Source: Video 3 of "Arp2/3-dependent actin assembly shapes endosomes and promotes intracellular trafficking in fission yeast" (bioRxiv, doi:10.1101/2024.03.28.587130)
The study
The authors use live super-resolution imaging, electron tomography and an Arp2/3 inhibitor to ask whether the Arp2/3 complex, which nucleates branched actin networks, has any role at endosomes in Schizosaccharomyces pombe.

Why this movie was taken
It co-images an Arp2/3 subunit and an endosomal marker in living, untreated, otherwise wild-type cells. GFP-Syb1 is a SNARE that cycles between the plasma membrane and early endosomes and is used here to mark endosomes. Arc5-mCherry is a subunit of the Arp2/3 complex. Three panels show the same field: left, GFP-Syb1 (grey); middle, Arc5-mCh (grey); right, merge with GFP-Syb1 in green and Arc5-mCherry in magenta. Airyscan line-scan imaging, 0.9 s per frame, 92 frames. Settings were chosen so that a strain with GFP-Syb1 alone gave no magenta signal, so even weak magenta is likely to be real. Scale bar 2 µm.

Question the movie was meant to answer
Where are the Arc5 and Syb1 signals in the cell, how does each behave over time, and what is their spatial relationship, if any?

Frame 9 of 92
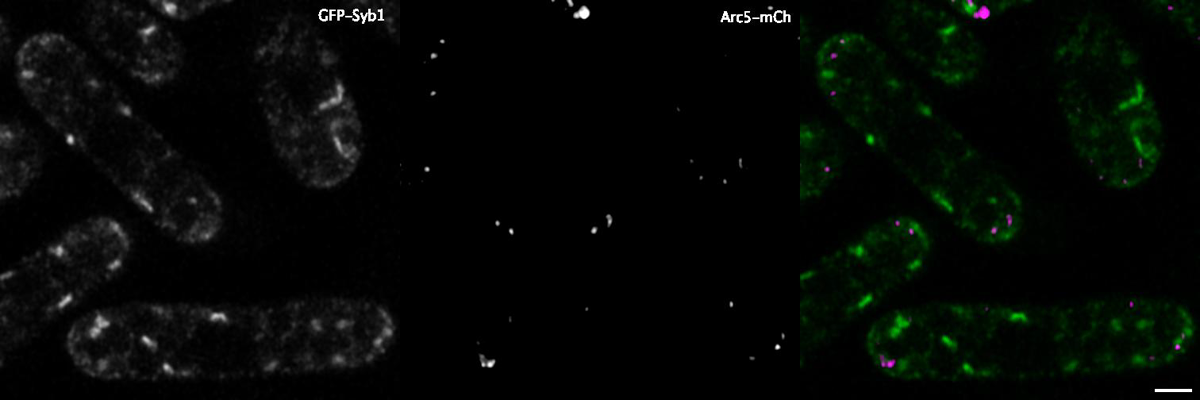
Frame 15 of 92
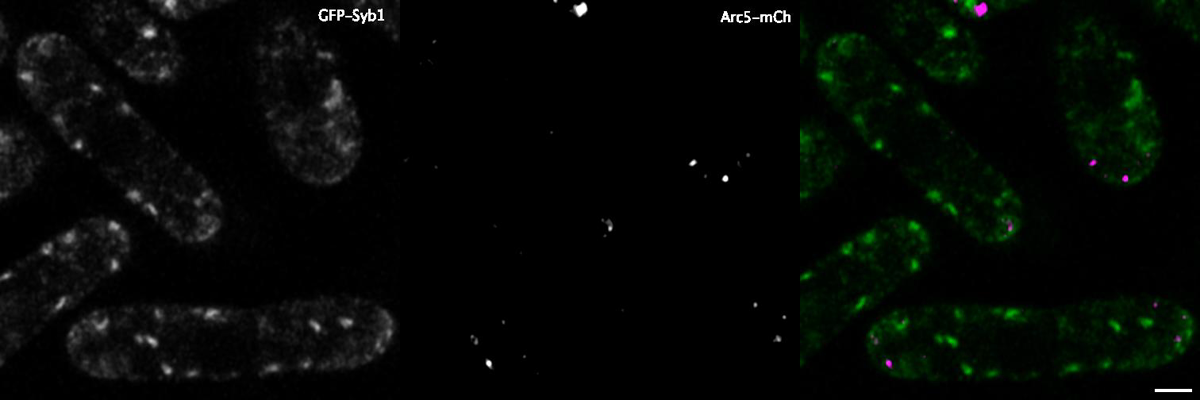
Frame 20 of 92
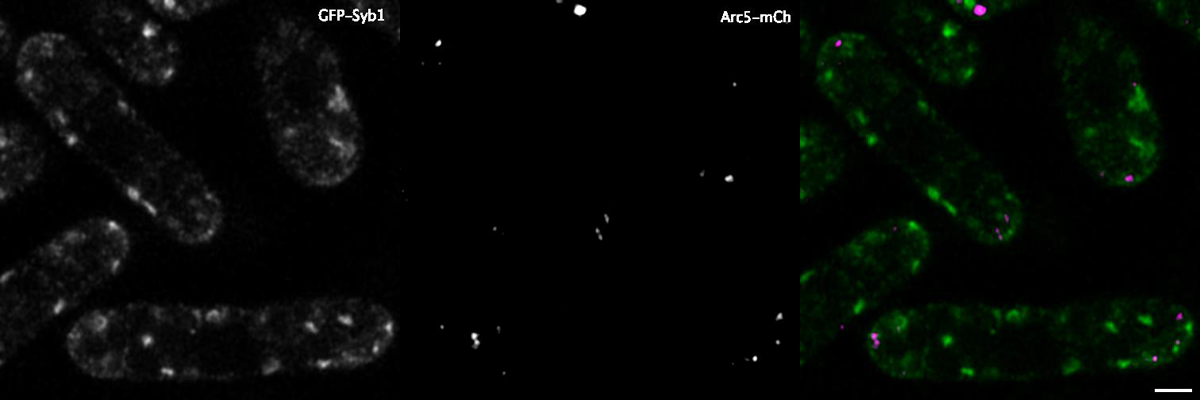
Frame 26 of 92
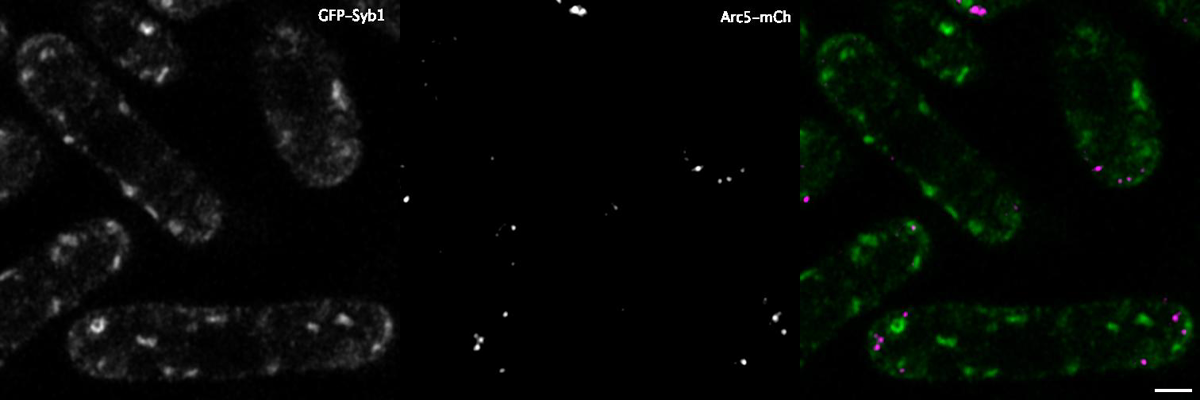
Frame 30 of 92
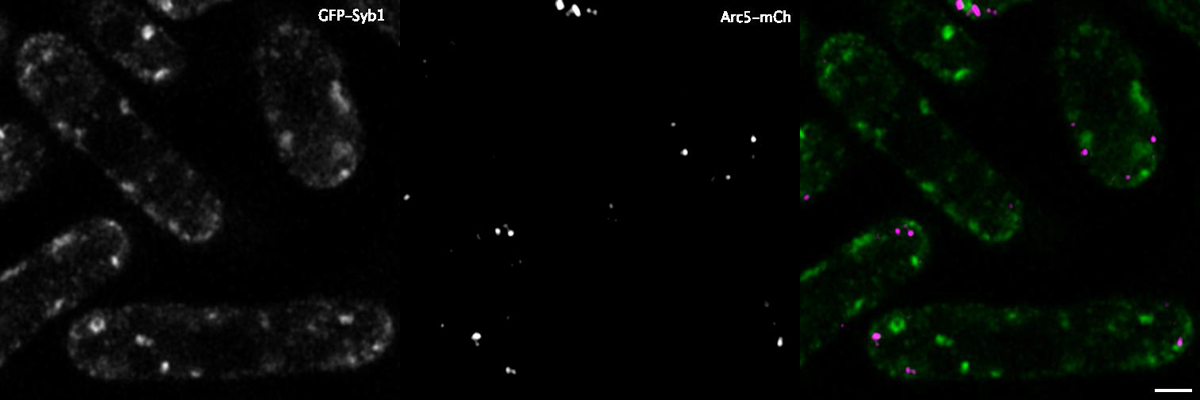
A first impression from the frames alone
One subcortical Arc5 site is occupied three times, with empty gaps between. Frames: Arc5 spots occupy nearly the same place, within a few tenths of a micrometre, around frames 6-19, 34-55 and 73-89. Between these episodes (about 24-30 and 57-71) the site is mostly empty and Arc5 at this tip sits elsewhere or nearer the cortex. Episode midpoints are roughly 30 s apart. During the second episode the spot barely moves for longer than 10 s. Established: an endocytic patch holds actin for about 20 s and should move inward and scatter after scission. Inference: there may be a fixed assembly site, such as a cortical landmark just out of focus or an anchored weakly labelled membrane, that fires, empties and fires again. The notes treated the episodes separately as ordinary patches and did not link them. Three episodes cannot establish a period.

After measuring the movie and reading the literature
Repeated actin spots at one yeast tip
Branched-actin spots do return to nearly the same place at one fission yeast tip, but not measurably more often than short-lived patches crowded into a small tip would by chance, so a special reusable site is not shown.

Fission yeast concentrates endocytosis at its growing tips, and each internalisation recruits a short-lived Arp2/3 patch. The first reader saw one place at the upper rod cell's lower tip occupied three times and proposed a fixed site that fires, empties and fires again.

The limits come first. This is one site at one tip, in one plane, without a coat marker. The single-tip statistics would miss three reused patches of ten almost every time. A rare special site is therefore unproven, not excluded.

The pixels support two of the three episodes. The cell does not drift. An Arc5 spot sits almost still about 0.5 µm inside the Syb1 edge in frames 31-55, and another about 0.2 µm away in frames 73-90; the first two-lobed around frame 44, so its 22 s need not be one event. Frames 6-19 are instead several spots, one of them travelling 0.44 µm. The gap at 18-30 is real; the one at 57-71 is occupied in 5-10 of 15 frames, depending on where the site is centred.

Do patches return more often than crowding predicts? At this tip 11 pairs of successive patches fell within 0.25 µm, against seven to eight by chance (p about 0.11, uncorrected for having chosen the tip). Reuse here is above expectation at every setting, which counts mildly for the reader's idea. Across six tips and 96 tracks there were 41 pairs against 43.8 expected (p=0.67). The pooled test detected planted 30% reuse in all runs and 20% in a third. Two tips in Video 2 (Lifeact) showed no excess either.

I also tested whether patches are born beside others. Births near a live patch were 18 of 96 against 16.4 (p=0.35). Allowing patches ended within six frames gave 29 against 23.9 (p=0.07), a weak trend that broken tracks could produce. Local seeding thus remains a possible contributor.

The published wild-type initiation rate, 0.030 patches/s/µm² (PMC7707826), implies several births per square micrometre during the movie, so return visits are expected; that is inference. The source paper shows Arc5 on endosomes and notes that most is cortical, but I found no analysis of recurrence there, nor in the literature searched.

The best reading is ordinary successive patches overlapping in a busy tip. Volumetric movies with an early coat marker would be needed to reopen it.

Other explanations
1. Fixed landmark or anchored membrane that fires repeatedly, about 6%. For: two compact, low-motion occupations 0.2 µm apart, with observed reuse above expectation at this tip. Against: not significant at this tip; no pooled excess in 6 tips or in Video 2; episode one is several spots; a second patch crosses the second gap.

2. New patches born beside or out of old ones, about 11%. Tested in a check by permuting positions within tips. Birth within 0.35 µm of a live patch: 18 of 96 observed, 16.4 expected, p=0.35. Live or ended within 6 frames: 29 of 96, 23.9 expected, p=0.07; one tip of 6 (bottom-cell left) p=0.03, this tip 5 of 10 against 3.5, p=0.14. So a weak trend, not corrected for multiple tests, and partly expected if the linker breaks one track in two. The hand-overs at frames 44 and 84 fit either.

3. Arc5 held on a Syb1 endosome, about 2%. For: the paper shows persistent Arc5 on endosomes (Fig 3E). Against: by eye no discrete bright Syb1 body tracks the spot; overlap not quantified.

4. Artefact, about 1%. Drift subpixel; sampled consecutive frames differ. The black-clipped Arc5 display hides weak signal, so 'empty' means below display threshold.

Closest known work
Nearest opened: PMC7707826 (passages). Fission yeast Fim1 patches gather at the cortex over about 5 s, then move in; wild-type initiation 0.030 patches/s/µm² in a medial plane. Same: frequent births of cortical patches. Differs: no site-reuse test in the passages read. Inference: about 2.5 births per µm² in 83 s before tip enrichment, so revisits are expected. What is left as new: only an unproven single-site recurrence.

Also opened in part:
- PMC6977972: patch lifetimes about 20 s (capping protein 18.4 ± 3.5 s) and a warning that neighbouring spots merge in dense data. Differs: single-molecule turnover.
- PMC6908435: Arc5 and Fim1 in fission yeast patches, little motility early in life. Differs: single events.
- PMC4985162: budding yeast Sec4 links exocytosis to local patch assembly. Differs: organism, and placement rather than recurrence.

Not opened: Basu and Chang 2011 (Dip1), known through PMC7707826's citation.
Searches in checks returned no report of a fixed recurring Arp2/3 site in fission yeast; the search covers titles and abstracts only.

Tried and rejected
Tried: drift registration; spot detection and four linking settings; occupancy at three disc centres; angular kymographs; reuse tests on mean and birth positions with uniform and smoothed nulls; planted-reuse controls; stationarity ranking; seeding test by permutation; Video 2 reuse test.

Rejected: a three-episode cycle (episode one mixed, second gap partly filled); the frame 31-55 stay as one clearly unitary patch; a loose-mask depth of 0.7-1.1 µm, replaced by the half-maximum edge; my first-draft count of 8 of 15 for the second gap (now 5-10 of 15).

Not done: no power control for the seeding or Video 2 tests, so those nulls are weak; Arc5-Syb1 overlap at the site; depth.

